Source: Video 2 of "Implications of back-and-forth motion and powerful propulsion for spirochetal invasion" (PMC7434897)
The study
The authors film single Leptospira cells in a glass flow chamber where liquid medium adjoins 1% agar, a stand-in for host skin dermis exposed to contaminated water. Separately, they measure swimming force with optical tweezers.

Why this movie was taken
Most of the work uses the saprophyte L. kobayashii; this movie shows a pathogenic species, L. interrogans (serovar Manilae), in the same chamber. The species follows from the file order and caption; it is not printed in the frames. Single panel, dark-field microscopy, no fluorescent marker: the cell is bright because it scatters light. Printed labels mark Agar (upper left) and Liquid (lower right); the white line segments mark the border. Leptospira cells are thin spirals, about 0.14 µm wide and roughly 20 µm long, whose ends can change between spiral and hook shapes. Border recordings were made at 250 frames per second; the file has 700 frames. No clock or scale bar.

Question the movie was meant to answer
How does a cell of this species move, and in which directions, around the border between liquid and agar?

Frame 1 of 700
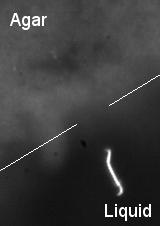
A single Leptospira interrogans cell lies in the liquid just short of the agar, its long axis pointing roughly toward the border, so it is placed to test what a swimmer does where free medium meets a gel. In Leptospira generally, the motor is hidden: one flagellum anchored near each pole lies in the periplasm, between the cell cylinder and the outer membrane. As the flagella rotate, they bend the ends and counter-rotate the helical cell body. Other work shows that a swimming cell usually has a spiral leading end and a hooked trailing end, while cells with matching ends tend to spin in place; switching the end shapes reverses travel without a turn.

Here the end away from the agar curls into a clear hook, and the end nearer the agar bends more slightly, while the middle stays fairly straight. The fine helix is not resolved, so the nearer end could be a spiral seen in projection or a shallow hook, and a still frame cannot show rotation or direction. The agar's polymer mesh, which scatters a diffuse haze, could obstruct the cell or give its rotating helix something to grip. The coming frames should show whether it approaches, enters, reverses or turns away.

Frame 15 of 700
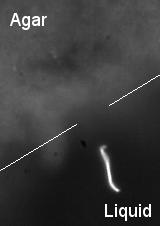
The cell's motors are running, and it is already moving slowly toward the agar: both ends sweep around the body axis while the whole body advances by just under a tenth of its length on roughly the same heading. The end away from the agar, hooked to one side at first, straightens in projection, bends to the opposite side and swings back more than once. The end nearer the agar also tips from side to side, and it blurs at times, probably because it moves fast or leaves the focal plane. This repeated side-switching fits bent ends gyrating as the periplasmic flagella turn inside them, rather than passive drift, which would carry a fixed shape along.

Both tips move forward together, so changing bend alone does not explain the gain, though over so short a distance slow swimming and drift both remain possible. Rotation sense cannot be read from these projections. The clear hook in the first note was one phase of this motion, so a spiral leading end and hooked trailing end cannot yet be assigned.

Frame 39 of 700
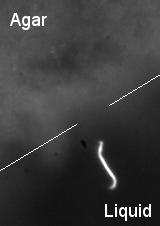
The cell keeps creeping toward the agar as both ends gyrate, gaining about another tenth of its length. The gain is steady across the interval and shared by both tips, so the motors are producing net thrust, although slow flow toward the gel is not excluded.

The end facing the agar passes repeatedly through a sharp bend to one side, a bend to the other, and a short smeared view. The sharp bend was already present in the previous interval, so these look like phases of one gyration rather than a switch from a spiral to a hook. Cells with matching ends spin without net migration in other work (PMC8837006), so the steady advance argues against two equally hooked ends.

The two ends bend toward the same side in some views and opposite sides in others, as expected if each polar motor drives its own end. The middle stays straight but rocks as the ends swing, probably from reaction forces on the body. The cell has not touched the agar.

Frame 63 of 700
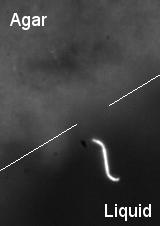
The cell keeps gyrating at both ends and moves slowly on toward the agar, by a little under a tenth of its length. Both tips take part in the advance, so it is a shift of the whole body and not only a changing bend at one end.

By the end of the interval both ends are in focus and strongly bent, to opposite sides. One view like this could suggest a hook at each end, but in other views the near end shows a double bend with a bright knot, which a simple planar hook would not give. Continued progress also fits unequal thrust better than two cancelling hooks.

The ends flip sides in most successive views and often point opposite ways. The straight middle tilts in step with them: it leans one way when the near end bends right and the far end left, and swings back when they swap. That coupling suggests the whole body gyrates as it balances torque from the polar motors. The ends are not one rigid S, because at one moment the near end looks straight while the far end stays hooked. The cell remains in the liquid.

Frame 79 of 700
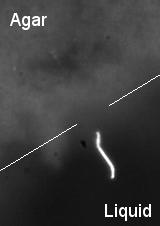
The cell continues its slow, steady approach, gaining nearly another tenth of its length while both ends gyrate. When it passes through nearly the same pose twice, both ends bent outward to opposite sides, it lies closer to the agar the second time. That removes most of the ambiguity from changing projection, though drift could still contribute.

The near end briefly shows two opposite kinks in quick succession, then a short, nearly straight tip. A simple planar hook would not give a double bend, so this end may be a spiral seen obliquely, although blur during fast gyration could also distort it. The far end still swings from a hook on one side to one on the other, through straighter views. A spiral leader pulling against a hooked trailer would give the net forward thrust seen here, but the shapes are not resolved well enough to assign. The cell remains in the liquid, with its near tip roughly a third of a cell length from the marked border.

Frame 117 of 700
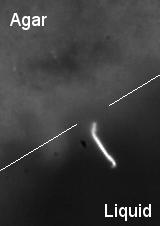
The cell keeps swimming toward the agar, near end first, at about the same pace as before. Between two matching poses, with the near end bent one way and the far tip only slightly curved, both ends advance by about a fifth of a cell length. Since both move together, roughly along the body axis, changing projection cannot explain the gain. Flow toward the gel is not excluded, but continued gyration and axial travel favour propulsion.

The ends also behave less alike. The far end still swings into a sharp, broad hook, while the near end again shows a double bend in one view and smears or blurs in others. That fits, without proving, a spiral leader and a hooked trailer whose thrusts do not cancel.

The near tip is now only about a sixth of a cell length from the marked border but still in liquid, so the gel has not yet tested it.

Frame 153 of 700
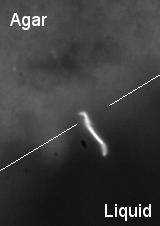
The cell swims on near end first, speeds up, and its leading tip crosses the marked border. The body advances by a little over a quarter of its length along its axis, and more than half of that gain comes in the last part of the interval, once the tip has reached the line. By the end, the tip lies about a seventh of a cell length on the agar side, while most of the body remains in liquid.

Crossing causes no stall, reversal or turn. If the views are evenly spaced in time, the cell is now moving well over one and a half times as fast as in open liquid. Other work reports that Leptospira swims more efficiently in gel-like fluids (PMC8837006), so polymer near the edge could be giving the helix better grip, but the movie does not report the cause. The leading end still flips from side to side beyond the line, so the gel has not clamped it. It may have entered a soft or loose margin, or passed above or below the gel edge, since the drawn border cannot give depth.

The leading end repeatedly shows a double kink, while the trailing end swings through a sharp hook. This favours the spiral-leader, hooked-trailer reading without proving it.

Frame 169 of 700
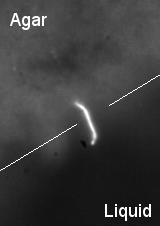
The cell reaches its fastest swimming so far as it drives into the agar side, and a little under half of its length now lies past the marked border. It advances by about a quarter of a cell length in fewer than half the frames that a similar gain took in the last interval. Both ends move together, so this is travel of the whole body. If the views are evenly spaced in time, the pace is more than twice that in open liquid.

The leading end keeps cycling between a double kink, a nearly straight segment bent the other way and a single smooth bend, so it still gyrates freely on the agar side. The trailing end, still in liquid, changes from a shallow bend to a clear hook and back. Heading barely changes apart from the rocking that accompanies gyration.

Faster progress argues against the mesh adding much drag here. The leading helix may be finding grip, or it may be passing through a loose margin or over the gel; depth remains unknown.

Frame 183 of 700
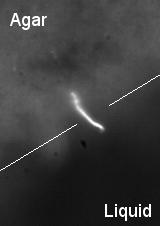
The cell keeps driving into the agar side, leading end first, with about two-thirds of its length now past the marked border. The tip gains roughly a fifth of a cell length at slightly below the previous pace, and the trailing end follows, though its swing sideways exaggerates its own advance.

Partway through, the leading end stops flipping from side to side. Its single bend gives way to a blurred tip, then a short zigzag with bright knots that persists in the last views. These are probably turns of a helix seen from the side, although uneven focus could contribute. The trailing end still flips its hook from one side to the other, so its motor is probably still turning. The loss of side-switching at the front alone suggests that contact with the gel is limiting that end's swing, or that its own motor has slowed.

The body also tilts by about 20 degrees as its rear swings sideways, and holds that angle over the last few views. This could be a slow phase of gyration, or pivoting about a front end partly held by the gel. The continued advance shows that the front is still sliding forward.

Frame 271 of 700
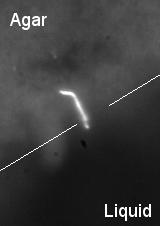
The cell drives in by another fifth of its length and then stalls, and the gyration of both ends changes sharply. Early in the interval the front loses its zigzag and bends sharply to one side, while the rear swings back and leaves about four-fifths of the cell past the border. From then on the cell makes no net progress.

The front stays in focus with the same bend and position in every successive view of this long stall. A front that had been flipping side to side is therefore held by the gel mesh, or its motor has paused; a gyration that happened to match the sampling rhythm is unlikely. The rear has also slowed. It had flipped sides in most successive views, but now drifts gradually between a small side hook, a compact end-on view and a blurred sweep. Its motor is probably still turning, but against a heavier load, perhaps because a front that can no longer roll stops the whole body from counter-rotating.

The blurring of the middle fits rear torque working against a held front. The agar side now seems to hinder this cell.

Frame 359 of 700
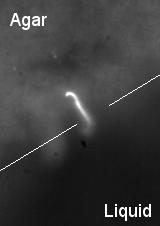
The cell's held front comes free, and the cell edges forward and then slides back. For the first half of the interval the front keeps its sharp, fixed bend while the rear swings slowly to the side and blurs, so rear torque still works against a held front. The front then rounds into a smooth arch as the rear draws in by about a tenth of a cell length, which leaves roughly nine-tenths of the body past the border. The front was therefore not permanently trapped: the gel's grip may have loosened, or its motor may have resumed or changed direction.

The arch holds for a while. In the last few views the front tip draws back by about a sixth of a cell length while the bend barely moves, and the blurred rear reaches a similar distance farther toward the liquid. Matching shifts at both ends are what the body sliding backward around its own bend would look like, so this is probably a short reversal without a turn. Gyration and tilt could add to it. A rounded front hook would suit a trailing end, but the rear is too blurred to call a spiral.

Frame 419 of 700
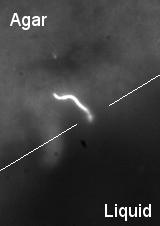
The cell goes back and forth around its bend and ends deeper on the agar side. First the front re-extends a little, then it shortens again until its tip is seen almost end-on, while a strongly blurred rear reaches out toward the liquid. This continues the backward slide suspected last time, although tilting out of focus probably exaggerates it.

The cell then reverses and threads forward. The front segment beyond the bend lengthens by about a quarter of a cell length, the rear draws in by a similar amount to lie almost on the border, and the whole body comes back into focus. The bend itself barely moves, as expected if the body slides around a corner, perhaps guided by a gap or obstacle in the mesh. This turns the body toward a course more nearly along the border. Most of the gain comes in one burst; later matching poses differ by only about a twentieth of a cell length.

After the burst the rear alternates in curvature from view to view. The front mostly keeps an upturned double bend and flips once to a downturned arch and back, so it is not clamped, but it swings far less than in liquid. The ends cannot yet be assigned as spiral or hook.

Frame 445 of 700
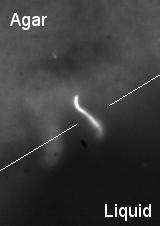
The cell has reversed and is backing out of the agar, with the end that had been trailing now leading toward the liquid. After a brief pause, the front segment beyond the bend shortens from about a third of the cell's length to almost nothing while the bend stays in place, so the body withdraws along the track it had threaded. The front then swings over to the opposite side, and about half of the cell now lies on the liquid side, compared with only the rear tip before. The last note described a real advance, but it was short-lived.

The cell changed direction without turning its body around, as *Leptospira* does in other work when its motors and end shapes switch. Both ends flip sides here, so active propulsion is likely, although elastic recoil from the gel could have helped. The new leading end looks hooked or blurred, so a spiral is not confirmed.

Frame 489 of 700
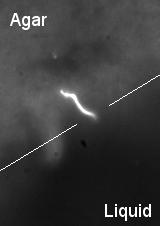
The cell has reversed again and is re-entering the agar, with its original front end leading, so the withdrawal never carried it out. After little net movement at first, the tip turns sharply aside, and the segment beyond this bend lengthens from almost nothing to about a quarter of the cell. The rear draws in to lie almost on the border.

The bend forms where the tip had just been and then stays put while the body slides through it. The cell is probably following a gap or corner in the mesh, perhaps the path it took before. Progress along the axis, with the rear still flicking between outward and downward bends, favours active propulsion over elastic recoil.

The advance slows, and the last two views barely differ. The front tip gains a small second kink, which could be a spiral turn or a further deflection by the gel. The cell is thus shuttling at the border without turning its body around, probably by switching its motors, although their rotation is not visible.

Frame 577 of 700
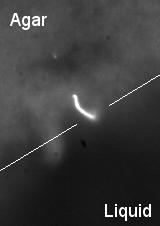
The cell stops threading into the agar and holds, and then its front begins to gyrate slowly while the body makes no confirmed progress either way. For the first half of the interval the front segment keeps almost the same place and shape, with bright knots in the same positions apart from one brief bend. Meanwhile the rear flicks between bends and drifts in and out of focus. The knots fit turns of a spiral seen side on, but a freely turning helix should alter between views, so the front is probably held by the gel or its motor has paused.

The front then comes loose. It rounds into an arch, turns almost end-on, hooks over to the opposite side, returns to its first side and re-extends, and then swings across again. Two such passes fit a bent end rotating slowly, so its motor is probably turning again, perhaps against a load. The front moves gradually through these poses rather than flipping from view to view as it did in liquid.

The visible cell is shorter by about a quarter to a third at the end, but the rear does not extend into the liquid: it stays at the border with a growing blur. The missing length is therefore probably foreshortening, as the front swings and the rear tilts out of focus, and not withdrawal.

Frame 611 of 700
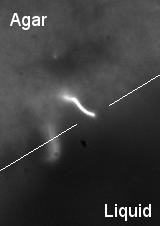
The cell has not backed out. Its front end is gyrating on the agar side, while the body makes almost no net progress. The front, short at first, lengthens over the first few views to about a quarter of a cell length beyond the bend. It then alternates between a sideways bend and an upturned double bend. In the last views it foreshortens into a diffuse blur that persists to the end of the interval, probably because the front now points out of the focal plane. The rear tip stays near the border, drawing in only slightly.

The body behind the bend stays sharp and nearly still, so any advance is slow. The front's repeated change of shape argues against a clamped tip or paused front motor. Its double bend fits a spiral, without proving one. The rear, in contrast, keeps a shallow hook with only small changes; opposing thrust or resistance from the gel could explain the stall.

A defocused, elongated body farther along the border sharpens slightly, possibly a second cell.

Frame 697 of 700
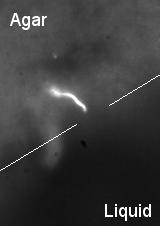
The cell resumes its advance and draws its rear off the border, so its whole visible length now lies on the agar side for the first time. Between similar poses, with the rear curved outward and the front kinked, both ends move forward by about a fifth of a cell length. Nearly all the gain comes early; later matching poses barely differ, so the cell stalls again.

The rear swings from outward to a sharp downward hook and back, so its motor is probably still turning. The kink holds its place for most of the interval while body passes through it, again suggesting that the mesh steers the cell. The front blurs around a bright knot, perhaps because it gyrates quickly or tilts to another depth, so full embedding is not shown.

Over the movie, the cell shuttled along its axis without turning its body around, yet ended deeper on the agar side. The defocused body across the border briefly sharpens and changes its bend, strengthening the second-cell reading.

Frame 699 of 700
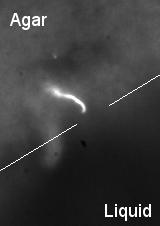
The cell ends the movie still gyrating on the agar side, with no measurable progress in this last step. The rear, nearly straight with a small terminal bend, rounds into a smooth hook whose tip curls toward the border. The kink in the body just behind the front flattens slightly, while the front stays blurred around its bright knot. These are successive distinct views, and the rear changed as quickly several times just before, so a turning polar motor swinging a curved end fits better than drift or slow relaxation of the gel.

Motor activity without advance suggests that resistance from the mesh, or opposing thrust from the two ends, is holding the cell back. The hooked rear suits a trailing end, but the blurred front cannot be confirmed as a spiral. The movie therefore closes with the cell past the marked border and active, its depth in the gel and its next direction unresolved.

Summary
The cell is driven by hidden periplasmic flagella, one near each pole in Leptospira generally, which make its ends gyrate and pull or push the body along its axis. In liquid it swam front first from the start: both ends gyrated while the body advanced steadily, by about a third of a cell length between frames 1 and 79. It sped up as the tip reached the border, around frame 140. At its fastest (frames 153–169) it moved more than twice as fast as in open liquid, if the frames are evenly spaced. By about frame 205 some four-fifths of the cell lay past the border. It then stalled for more than 100 frames with the front bent and motionless, while the rear changed from rapid flipping to slow swings. Next it edged forward, slid back a little (about 351–379), threaded around its bend (by 419), backed out by about 0.3 of its length (by 445) and re-entered (by 489). After another hold it advanced until its whole visible length lay on the agar side (from about 640).

If all distinct frames were kept at 250 per second, the movie spans about 1.4 seconds. The fastest stretch would then be about 8 cell lengths per second, or roughly 150 µm per second for a 20 µm cell, which seems implausibly fast. Frames may have been skipped, so no absolute rate is safe.

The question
Partly answered. The cell swims along its long axis with its ends gyrating, crosses from liquid to the agar side, and shuttles there in both directions without exchanging its ends. Frames 1 to 205 show the approach and crossing, 351 to 379 a small probable withdrawal, 419 to 445 the clearest one, 489 the re-entry, and 699 the final position. The shortening around frames 550–577 was a slowly gyrating, foreshortened front, not a withdrawal. The body axis also swung by roughly 40 degrees between frames 1 and 699, so the heading was not fixed.

One cell cannot show how typical this is. Depth, rotation sense and end shapes stay unresolved, so neither full embedding nor a spiral-leader, hooked-trailer arrangement is proven.

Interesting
The bend stays at nearly the same place in frames 271 and 489, and close to it in 699, while different parts of the body occupy it. A pore or obstacle may steer a flexible cell. I am fairly confident of the fixed site but not of its cause. Imaging fluorescent agar and the cell in three dimensions would test this.

Reversals appear only after entry. In other work Leptospira reverses more often in viscous media (PMC8837006), so resistance might promote switching here, but chance is equally possible with one cell. Reversal rates could be compared across many cells, in liquid and at several agar concentrations, with viscosity-matched medium as a control.

Contact with the agar side first speeds the cell and then stops it. During the stall around frames 205–319 the front keeps one shape while the rear still moves, but far more slowly than in liquid. The gel may hold the front and load the rear motor through the body, or the two polar motors may have changed independently. I am confident that the front was still and the rear slowed, but not of the reason. Simultaneous high-speed tracking of both ends, with one end held in a trap, could separate pausing from stalling.

